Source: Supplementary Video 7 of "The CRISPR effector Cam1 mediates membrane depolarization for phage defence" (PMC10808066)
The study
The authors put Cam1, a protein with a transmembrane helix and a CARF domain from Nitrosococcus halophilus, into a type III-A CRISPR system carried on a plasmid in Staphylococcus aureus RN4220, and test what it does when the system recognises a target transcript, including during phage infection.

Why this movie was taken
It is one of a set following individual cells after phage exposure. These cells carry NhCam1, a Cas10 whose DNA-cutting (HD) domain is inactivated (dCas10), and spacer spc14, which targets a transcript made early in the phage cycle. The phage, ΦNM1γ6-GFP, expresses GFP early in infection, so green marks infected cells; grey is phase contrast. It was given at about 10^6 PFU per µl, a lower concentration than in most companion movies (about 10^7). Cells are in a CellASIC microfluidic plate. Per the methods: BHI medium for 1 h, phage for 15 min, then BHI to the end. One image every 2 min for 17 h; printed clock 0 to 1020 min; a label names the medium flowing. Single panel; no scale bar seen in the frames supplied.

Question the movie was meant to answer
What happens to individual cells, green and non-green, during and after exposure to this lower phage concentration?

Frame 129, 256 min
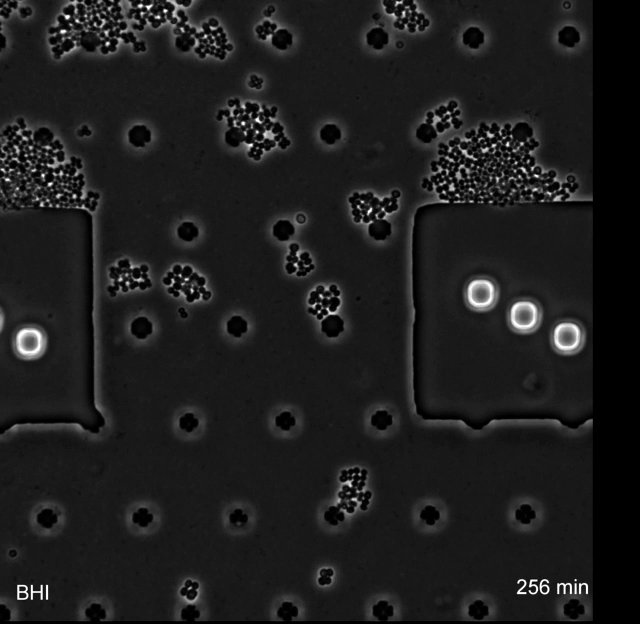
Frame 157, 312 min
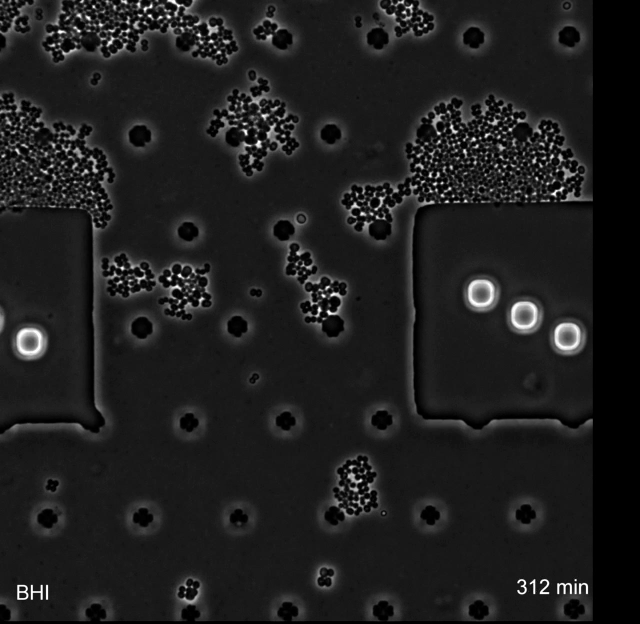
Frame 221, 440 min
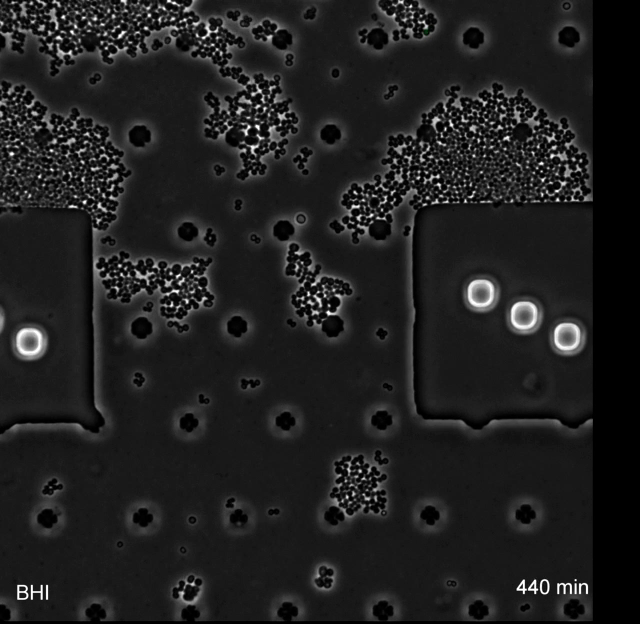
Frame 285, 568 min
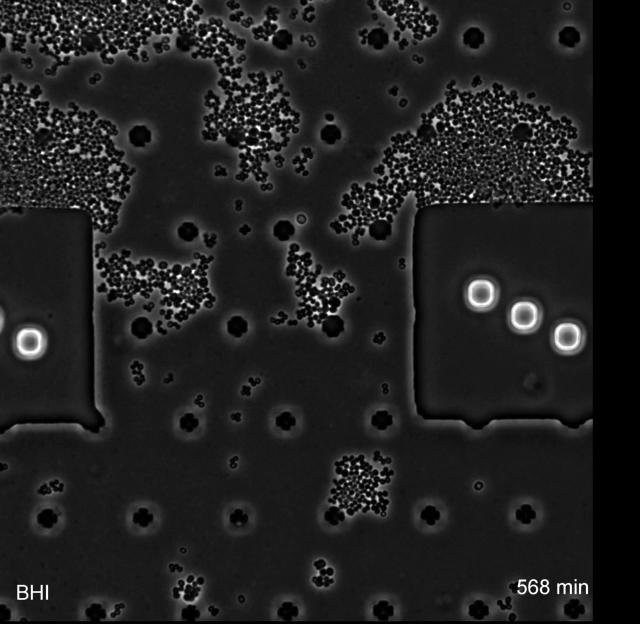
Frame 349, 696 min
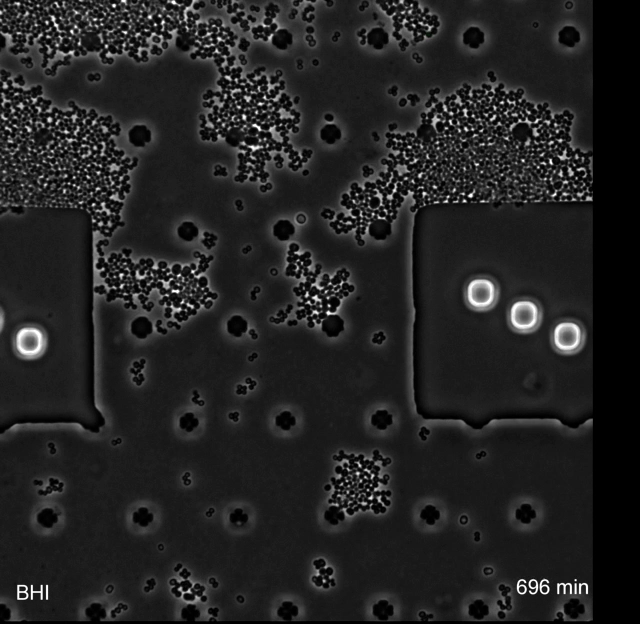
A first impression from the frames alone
Enlarged, phase-dark, GFP-negative cells appear in one small cluster and persist to the end. Seen: by about 174-204 min (frames 88-103) the right half of the pair of clusters beside the left block is made of visibly larger cocci than the left half, only a few cell widths away and in the same medium. As the clusters merge (312-348 min), smaller cells fill in, but several large, round, dark cells remain along the upper margin and seem to keep their places to 1020 min. Similar large dark bodies sit beside the upper-middle pillar, where the pillar complicates the reading. Known: a staphylococcus that gains volume without completing septation enlarges, and arrest by CRISPR effectors can leave few or no GFP-positive cells. Inference: the size difference may follow lineage rather than environment. These cells may have been hit by phage and stopped dividing without visible GFP (Cam1-held infection), or may be a spontaneous division-defective lineage. The notes looked for arrest in group size and GFP and did not consider cell size.

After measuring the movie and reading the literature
A few swollen, non-dividing cocci in growing clusters
About eight staphylococci in this movie swell without visibly dividing and stay put to the end, but they lie in several clusters that keep growing and show no visible sign of phage, and without a matched no-phage control the cause cannot be told.

The test that would settle the cause, a no-phage run of this strain in this medium, with raw GFP, cannot be made from the published files. So this report is about what is seen.

Three cells followed in the right-hand cluster do swell and stop dividing. Two sisters separate at about 90-115 min, after the 60-75 min phage pulse, and grow from about 5.4 to 7-8 px inscribed diameter by 260 min; a third goes from 5.1 to 7.9 px by 312 min. Typical cells are 4-5 px. All three are in place at the end with no division seen in the sampled frames. No green is displayed there, but the display is clipped at black.

The setting is different from the first description. About eight such bodies, counted by eye, lie in several clusters. The right-hand cluster's median size is close to its neighbour's, its area grows 3.5-fold against 3.6-fold, one of its other large cells divides, and one was already large during phage exposure.

Were they halted by Cam1 after infection? Untested. Against: in Video 6, same strain and more phage, green cells do not swell (4/58 above 6.5 px, then 0/30), and these cells gain volume for hours. Swollen cells also appear in Video 4, with active Cas10, and in Video 10 before phage (10/70). For: in Video 1, without phage, they are nearly absent (3/284 early, 0/496 later), and lasting very large cells are clearer here than in Video 4, where a strict position test finds none and inspection about three. Video 1 is another experiment with fast growth, so phage and growth rate cannot be separated.

My best guess, at about even odds, is that division lags behind growth in a minority of cells while growth slows. The nearest published alternative is Gp11 of ΦNM1, which enlarges S. aureus when overexpressed; a failed infection might leave such a cell without GFP. I did not check that this phage derivative keeps gp11, and openly infected cells here do not become as large.

The paper does not discuss cell size in the parts read. Extended Data Fig. 9g shows what appear to be neighbouring clusters of this movie with large cells, unremarked; Extended Data Fig. 7, named in the video caption, has no such panel. Automatic counts of large objects include clumps and debris and are upper bounds. What remains new is small: a few swollen, GFP-negative, persistent cells of unknown cause.

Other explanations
1) Early phage function blocks division in an infection that fails before visible GFP (about 20%). ΦNM1 Gp11 enlarges S. aureus (PMC11237401). For: timing; present in both spc14 movies, nearly absent in Video 1. Against: openly green cells do not get this big; Video 10 has 10/70 cells above 6.5 px before phage; I did not verify that ΦNM1γ6 keeps gp11.
2) Cam1-held infection without visible GFP, as proposed (about 12%). For: timing; persistence stronger with dCas10 than with active Cas10. Against: in Video 6, same strain and higher dose, infected cells are green and do not swell (4/58 above 6.5 px at f60, 0/30 at f75); these cells gain volume for 2-3 h.
3) Heritable spontaneous division defect (about 10%). For: topA and topB are sisters. Against: scattered over clusters; neighbours normal. Founders were not traced.
4) Focus, stacking or clumps (about 8%). Several automatic hits are clumps, and the bodies beside the pillar may be stacked; the three followed R cells are clean discs that grow gradually.

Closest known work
PMC11237401 (passages opened): nearest. Overexpressed ΦNM1 Gp11 enlarges S. aureus with faulty septa. Same: species, parent phage, enlargement with impaired division. Differs: overexpression, no CRISPR; nothing here shows Gp11 at work. PMC10808066 (opened): source; arrest by Cam1, no size result. PMC11708336, PMC10888962 (openings only): Csm6 growth arrest and relief by Cas10. PMC10127798 (opening only): prophage-encoded abortive infection. Left as new: only that about eight GFP-negative cells swell and persist in this movie.

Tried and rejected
Watershed diameters merged or split touching cells, so inscribed circles were used. A first whole-field count included block edges and pillars; redone with masks. Even then the >6.5 px counts include clumps, pillar pieces near (238,517) and debris, so they are upper bounds: main 16/358 and Video 4 12/194 at f130 should not be read as rates. Backward tracks before about f52 follow the mother; topB lost at f157. Fixed-position persistence misses cells carried by colony movement, which affects Video 4. No significance test: cells in a colony are not independent. The first version of this report misadded the Video 1 count (correct: 3/284) and called the proposed interpretation unsupported; the persistence difference between movies made me soften that to 'cannot tell'.

